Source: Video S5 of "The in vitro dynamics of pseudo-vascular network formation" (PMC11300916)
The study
The authors seed cancer cell lines from brain, breast, head and neck, and skin tumours on a basement membrane extract, film them over time, and measure any networks with image analysis. This tube assay is used as an in vitro test of vasculogenic mimicry, in which cancer cells themselves form vessel-like structures. Drug effects are tested separately.

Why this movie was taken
It is the example movie for MOC1, a mouse head and neck squamous carcinoma line, one of seven lines compared. By the general protocol, 60,000 cells in 300 µl of endothelial basal medium (EBM-2) are seeded per well of a coated 24-well plate. Imaging is label-free phase contrast in an Incucyte S3 at 4x, with no fluorescent marker; each well is imaged in four quadrants. One field is shown, probably of untreated cells (the caption gives only the cell line). Frames are 1 h apart; the printed clock runs from 0 h to 2 d 23 h. Scale bar 1 mm; field 4.34 x 3.25 mm.

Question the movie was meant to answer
How does the arrangement of MOC1 cells on the extract change over time, and do they form a connected network, and if so when and how stable is it?

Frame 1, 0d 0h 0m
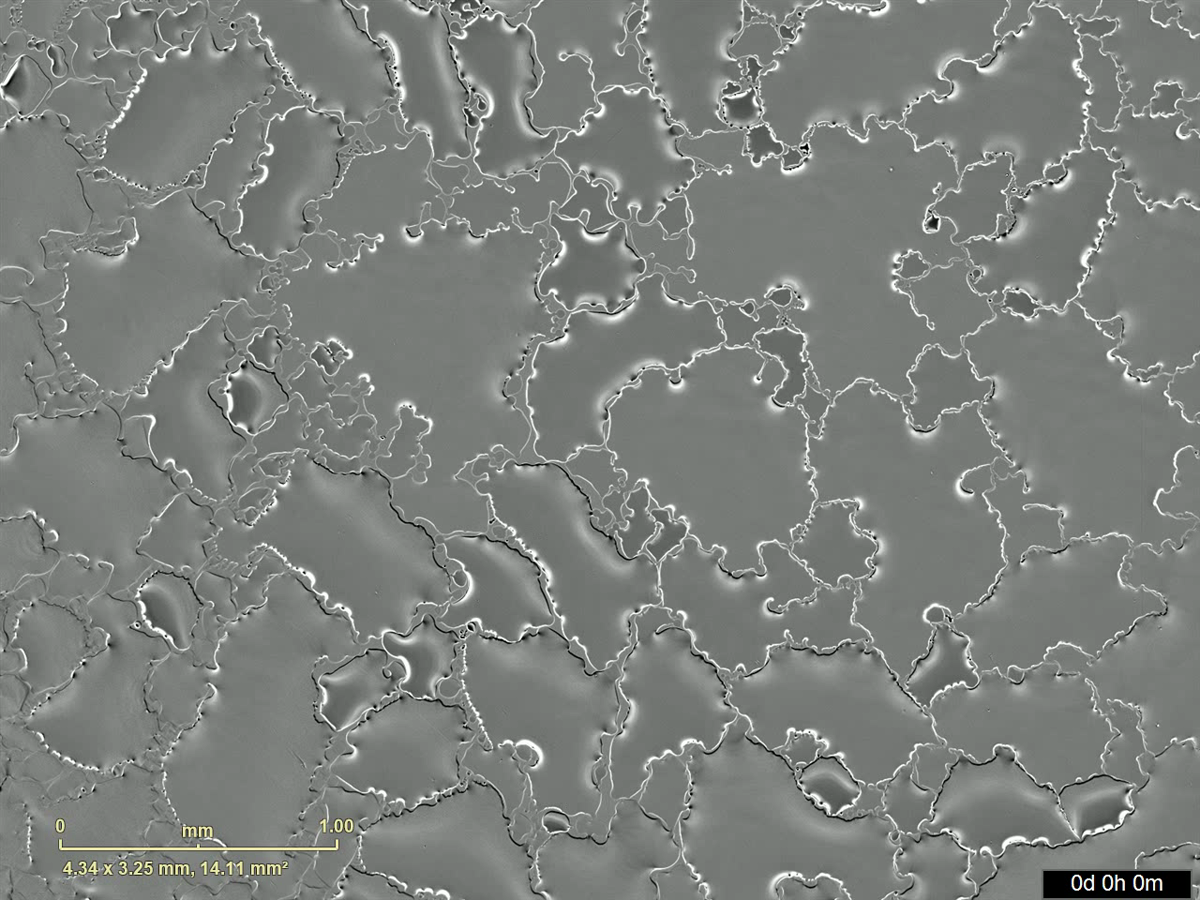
MOC1 cells are mouse oral squamous carcinoma cells, an epithelial tumour line, placed here on a basement membrane extract: a soft gel, typically rich in laminin and collagen IV, that cells bind through integrins. In other tube assays, cells settle, attach, pull on the gel and one another, and line up into cords enclosing cell-free spaces. Epithelial cells held together by cadherin junctions may instead round up into clusters, so the outcome depends on the balance between matrix adhesion, cell-cell adhesion, traction and migration. The experiment asks which arrangement MOC1 adopts and whether it lasts. Cords alone would not demonstrate a lumen or flow.

At time zero the cells should be freshly settled, rounded and dispersed. The stated dose, if spread evenly, predicts roughly 300 cells per mm², or over 4,000 in this field, yet the broad patches contain almost no discernible cells. The scalloped, double-edged lines already meshing the field are therefore poor evidence of tumour cords: they are most likely boundaries between condensation droplets or liquid films on the plate, masking the cells. Cords formed before the first scan are a less likely alternative. The cells' true starting arrangement cannot yet be read, and this mesh should not be counted as a network.

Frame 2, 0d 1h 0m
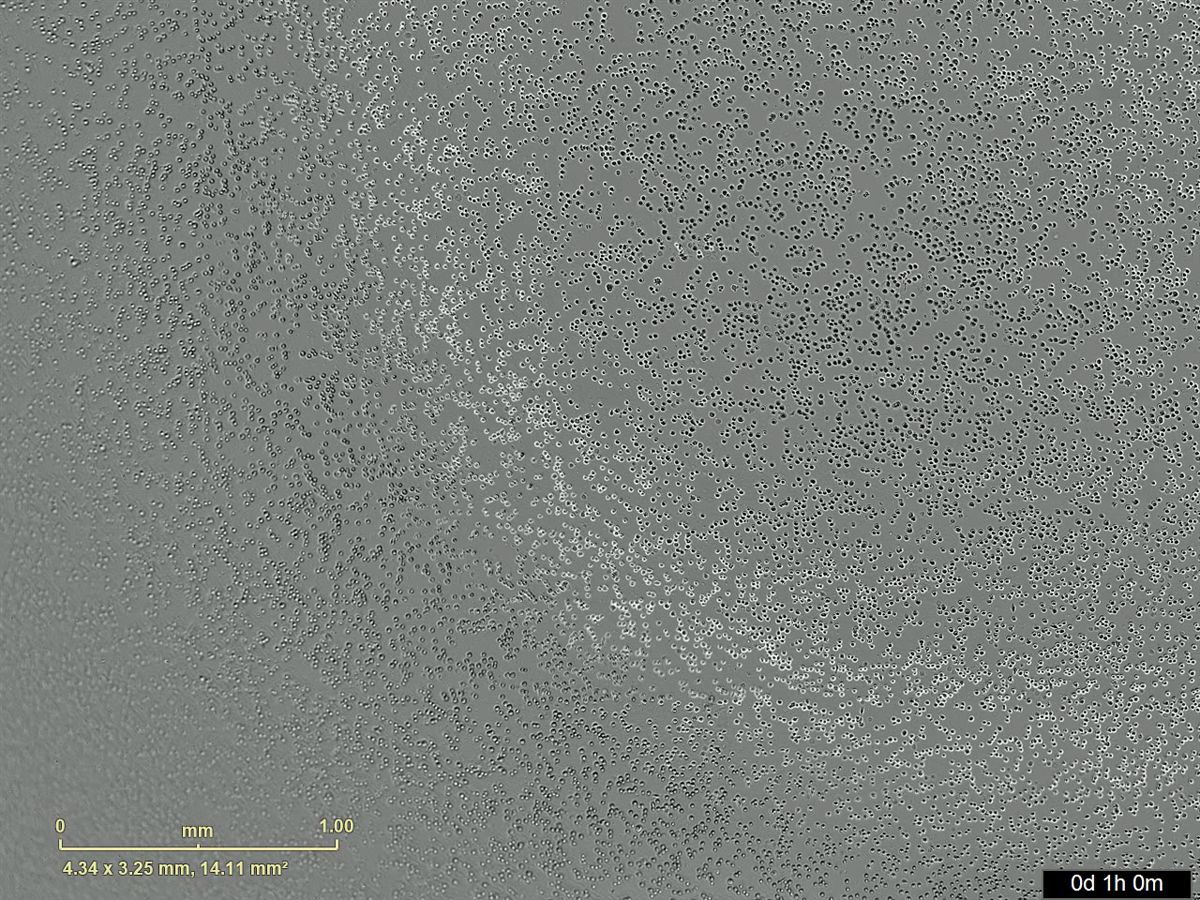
The MOC1 cells are now readable as a dispersed population of single, rounded cells at an early stage of attachment, with no network. They lie at about 700 per mm² where the image is sharp, roughly twice what an even spread of the stated dose predicts, so cells probably settled unevenly across the well or more were seeded. At this crowding many already touch in pairs or short runs, no more than chance spacing would give. Few show protrusions at this magnification, so spreading and pulling on the gel have barely begun. Integrins are probably engaging laminin at this stage, but rounded outlines cannot distinguish bound cells from merely settled ones.

This supports the earlier reading of the first-frame mesh as condensation or a liquid film: real cords would hardly dissolve into evenly scattered single cells within an hour. Hour 1 is therefore the usable starting point. The curved shift from dark to bright cells probably reflects the meniscus or an uneven gel surface altering phase contrast, not different cell states.

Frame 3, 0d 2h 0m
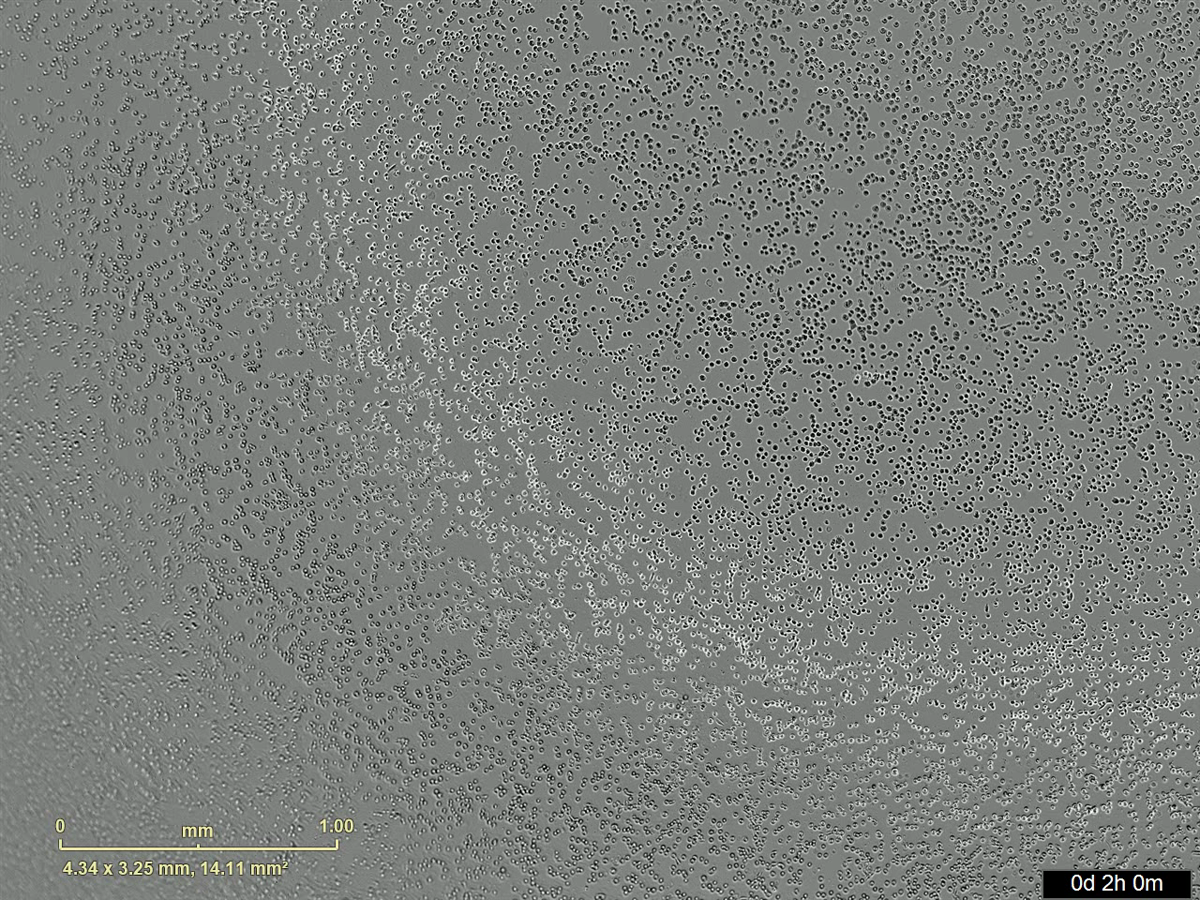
The MOC1 cells remain mostly single and rounded, and they have largely stayed where they settled. Once the whole-field shift of roughly 0.1 mm is discounted, about three-quarters of the cells sit within a few micrometres of their place an hour ago, with the same neighbours in the same pairs and beaded runs. Contact has therefore not measurably increased, and there is little sign yet of cells crawling or being drawn together through the gel. Adhesion to the gel probably already holds them, although merely settled cells in still medium would also stay put.

The first real change is in shape: a few scattered cells are now pointed or flattened, some tapering to a spindle, while their neighbours stay round. These are probably the earliest cells to extend actin-driven protrusions on laminin.

No long protrusions or continuous cords link the runs, so there is still no network. The bright-cell zone has moved outward by a few tenths of a millimetre, more than the cells themselves, while cells on both sides keep the same rounded form. This strengthens the reading of that boundary as optical, not a wave of cell change.

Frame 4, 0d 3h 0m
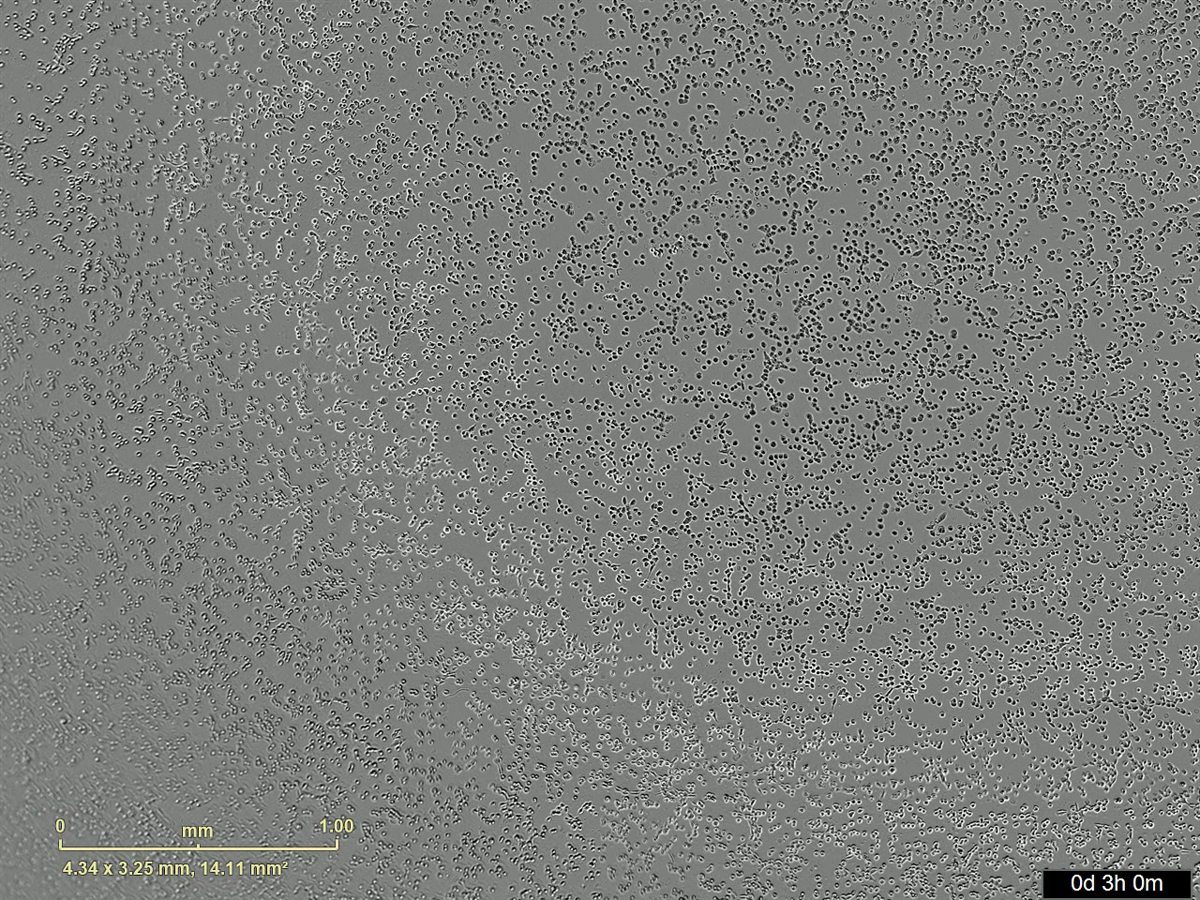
A minority of MOC1 cells have polarised and spread, so the change seen in a few cells an hour ago is now widespread. Scattered among still-round neighbours are more pointed, spindle-shaped cells, some with thin processes a few cell diameters long. This probably reflects integrin binding to laminin triggering actin-driven protrusion, with actomyosin then pulling on the new contacts. The faint streaks beside some groups could be such processes or gel drawn taut by them; phase contrast at 4x cannot separate the two.

Cells are also starting to shift relative to one another, with fewer holding their exact places than in the previous hour. Irregular clumps of roughly five to ten cells and short chains are present, but at this crowding chance contacts would produce similar groups, so any net gathering is still slight. Protrusions may help cells reach and reel in neighbours, with cadherins probably holding them together. Most cells nevertheless remain round, and the chains are short and disconnected, so there is no network yet.

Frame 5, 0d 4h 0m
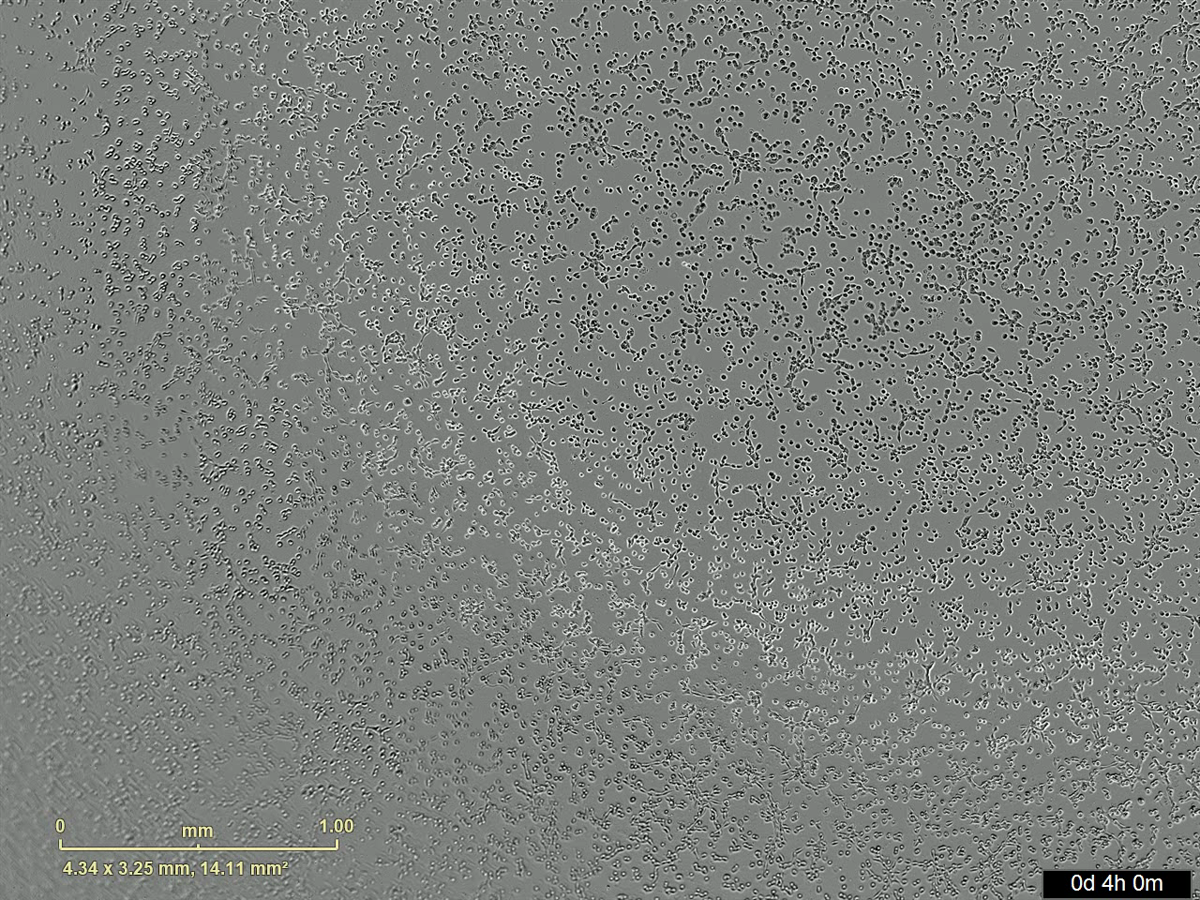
The MOC1 cells have moved from scattered polarisation to local collective assembly. Over this hour, many more have stretched into spindles, and these now join end to end in branching chains or point inward around small clumps, forming star-like groups a few hundred micrometres across. Round cells remain common, especially those standing alone, while elongated cells are mostly found in groups.

That pattern suggests that cells respond to their neighbours as well as to the gel. Actomyosin traction from a clump probably strains the matrix around it, and nearby cells extend along the lines of tension, which would bring them into contact and add to the pull. Attraction to secreted factors, or guidance by direct contact, could produce similar stars, and hourly label-free frames cannot separate these.

Spindles appear on both sides of the optical boundary, so the response is not confined to one zone. The chains still end in open gel without enclosing clear meshes: these are network precursors, not yet a connected network.

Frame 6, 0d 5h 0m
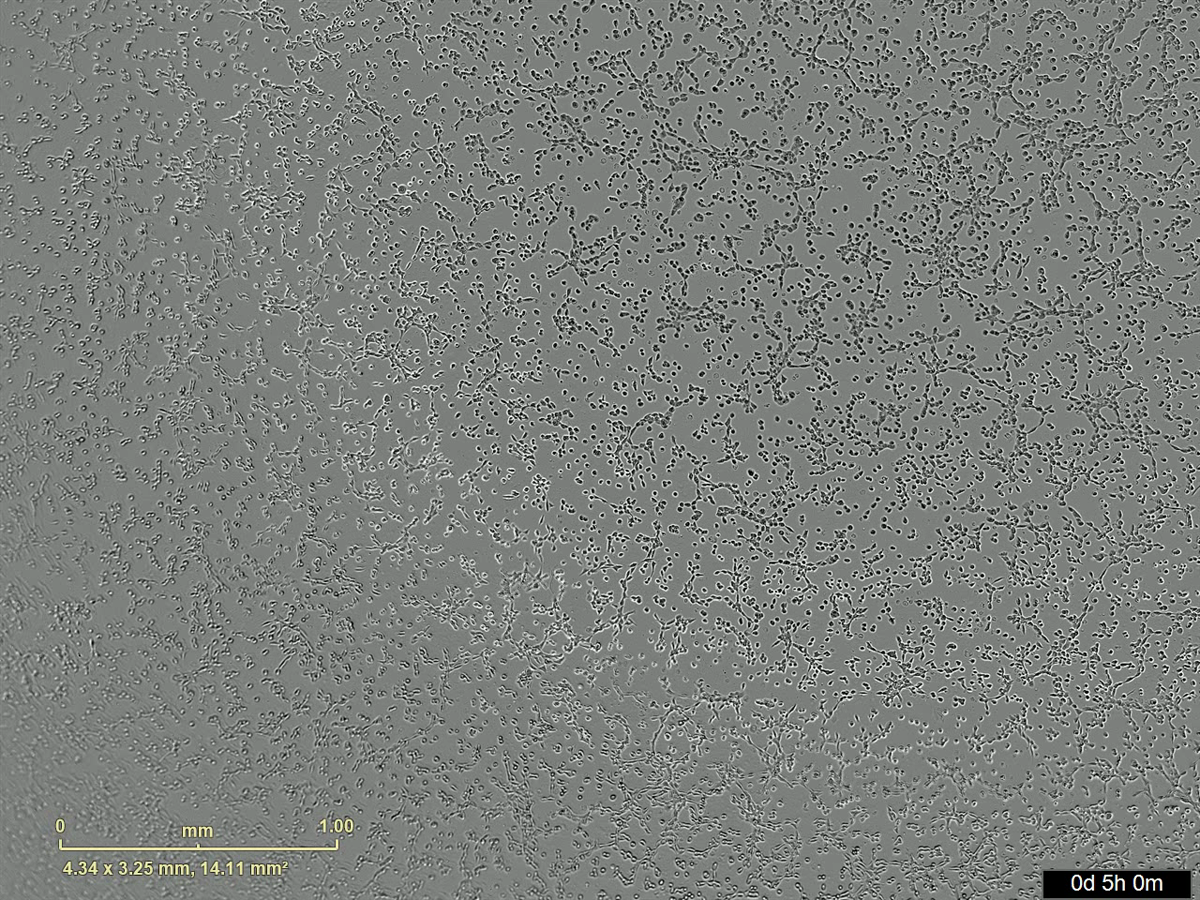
The MOC1 groups are beginning to link, so assembly is moving from isolated stars toward short multicellular cords. Spindle cells now line up end to end and side by side in chains several cells wide in places, the longest running about half a millimetre and joining neighbouring clumps. A few curve around patches of cell-free gel a couple of hundred micrometres across, making the first partial meshes.

An hour is too short for division to build these chains, so existing cells must be elongating and being recruited. Each clump probably pulls on the gel, and where the strain from two clumps overlaps, the cells between them align and bridge the gap. That fits the traction idea from 4 h, although migration along neighbouring cells' processes would look similar.

Many single cells are still round in the spaces between, and most chains still end freely. Connection is therefore local and patchy, short of a field-wide network.

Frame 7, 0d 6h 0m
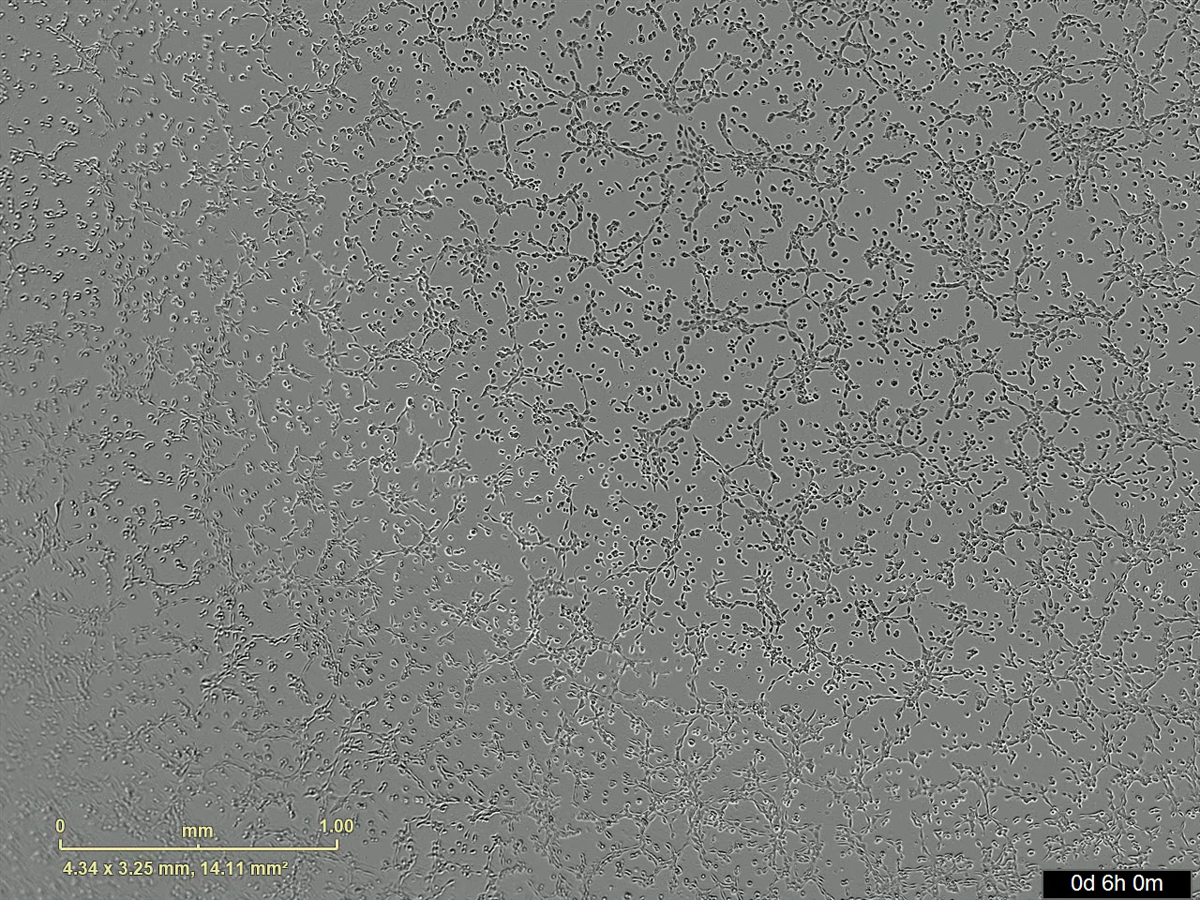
The MOC1 cells are joining their local cords into a regional, still incomplete mesh. Star-like clumps now act as junctions for several cords, some linked runs reach roughly 0.7 mm, and cells enclose a few clear gaps, including a ring a little over 100 µm across. Many cells that were round an hour ago are now spindles or teardrops, so spreading and alignment have advanced together.

Existing cells are probably being drawn in by actomyosin traction through the gel and secured by cell-cell adhesion. Fewer loose cells close to several cords, with wider bare gel beside them, fit that recruitment. Some cells standing apart have now elongated too, so spreading does not strictly require neighbour contact, although gel strain could still reach them.

Numerous round cells remain in the gaps, and many branches still end freely. The network is emerging in patches but does not yet span the field, and the cords remain loosely beaded rather than compact.

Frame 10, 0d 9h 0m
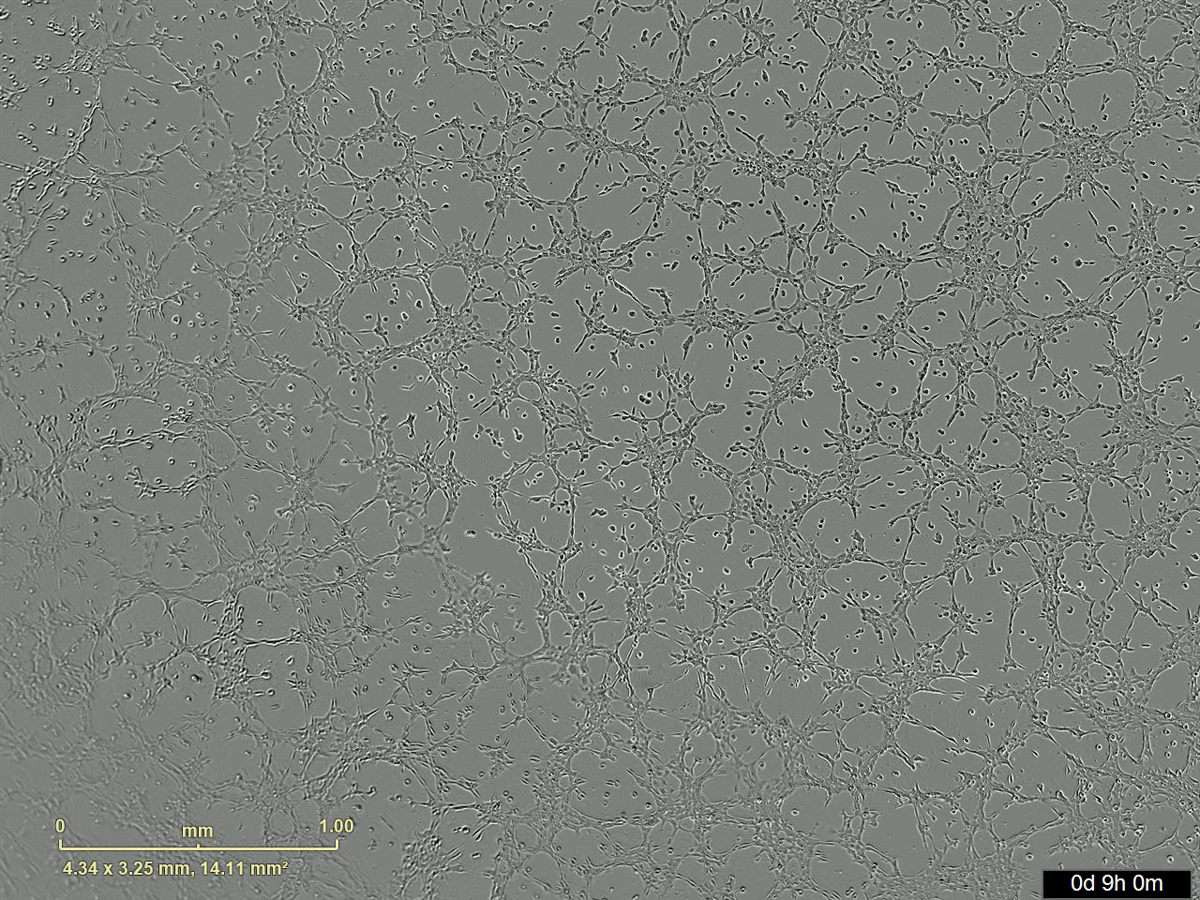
The MOC1 cells have now joined their regional patches into a polygonal network spanning most of the field, answering whether this line can connect. Most of the closure was in place by 8 h: cords met between neighbouring junctions and enclosed gaps roughly 150–400 µm across. From 8 to 9 h the layout largely held while strands were refined and the gaps became cleaner.

Loose cells are fewer, and many of those left are spindles, some pointing toward a nearby cord, so recruitment is still depleting the interiors. Cells now crowd into multicellular junctions linked by slimmer, straighter cords, and several gaps have smooth, concave edges. This suggests cords under actomyosin tension, balanced by cell-cell adhesion and anchorage to the gel, although alignment by migration could contribute.

Many branches still end freely, and connection is harder to judge toward the poorly resolved well-edge side. The network is young: its durability is untested, and no lumen can be inferred.

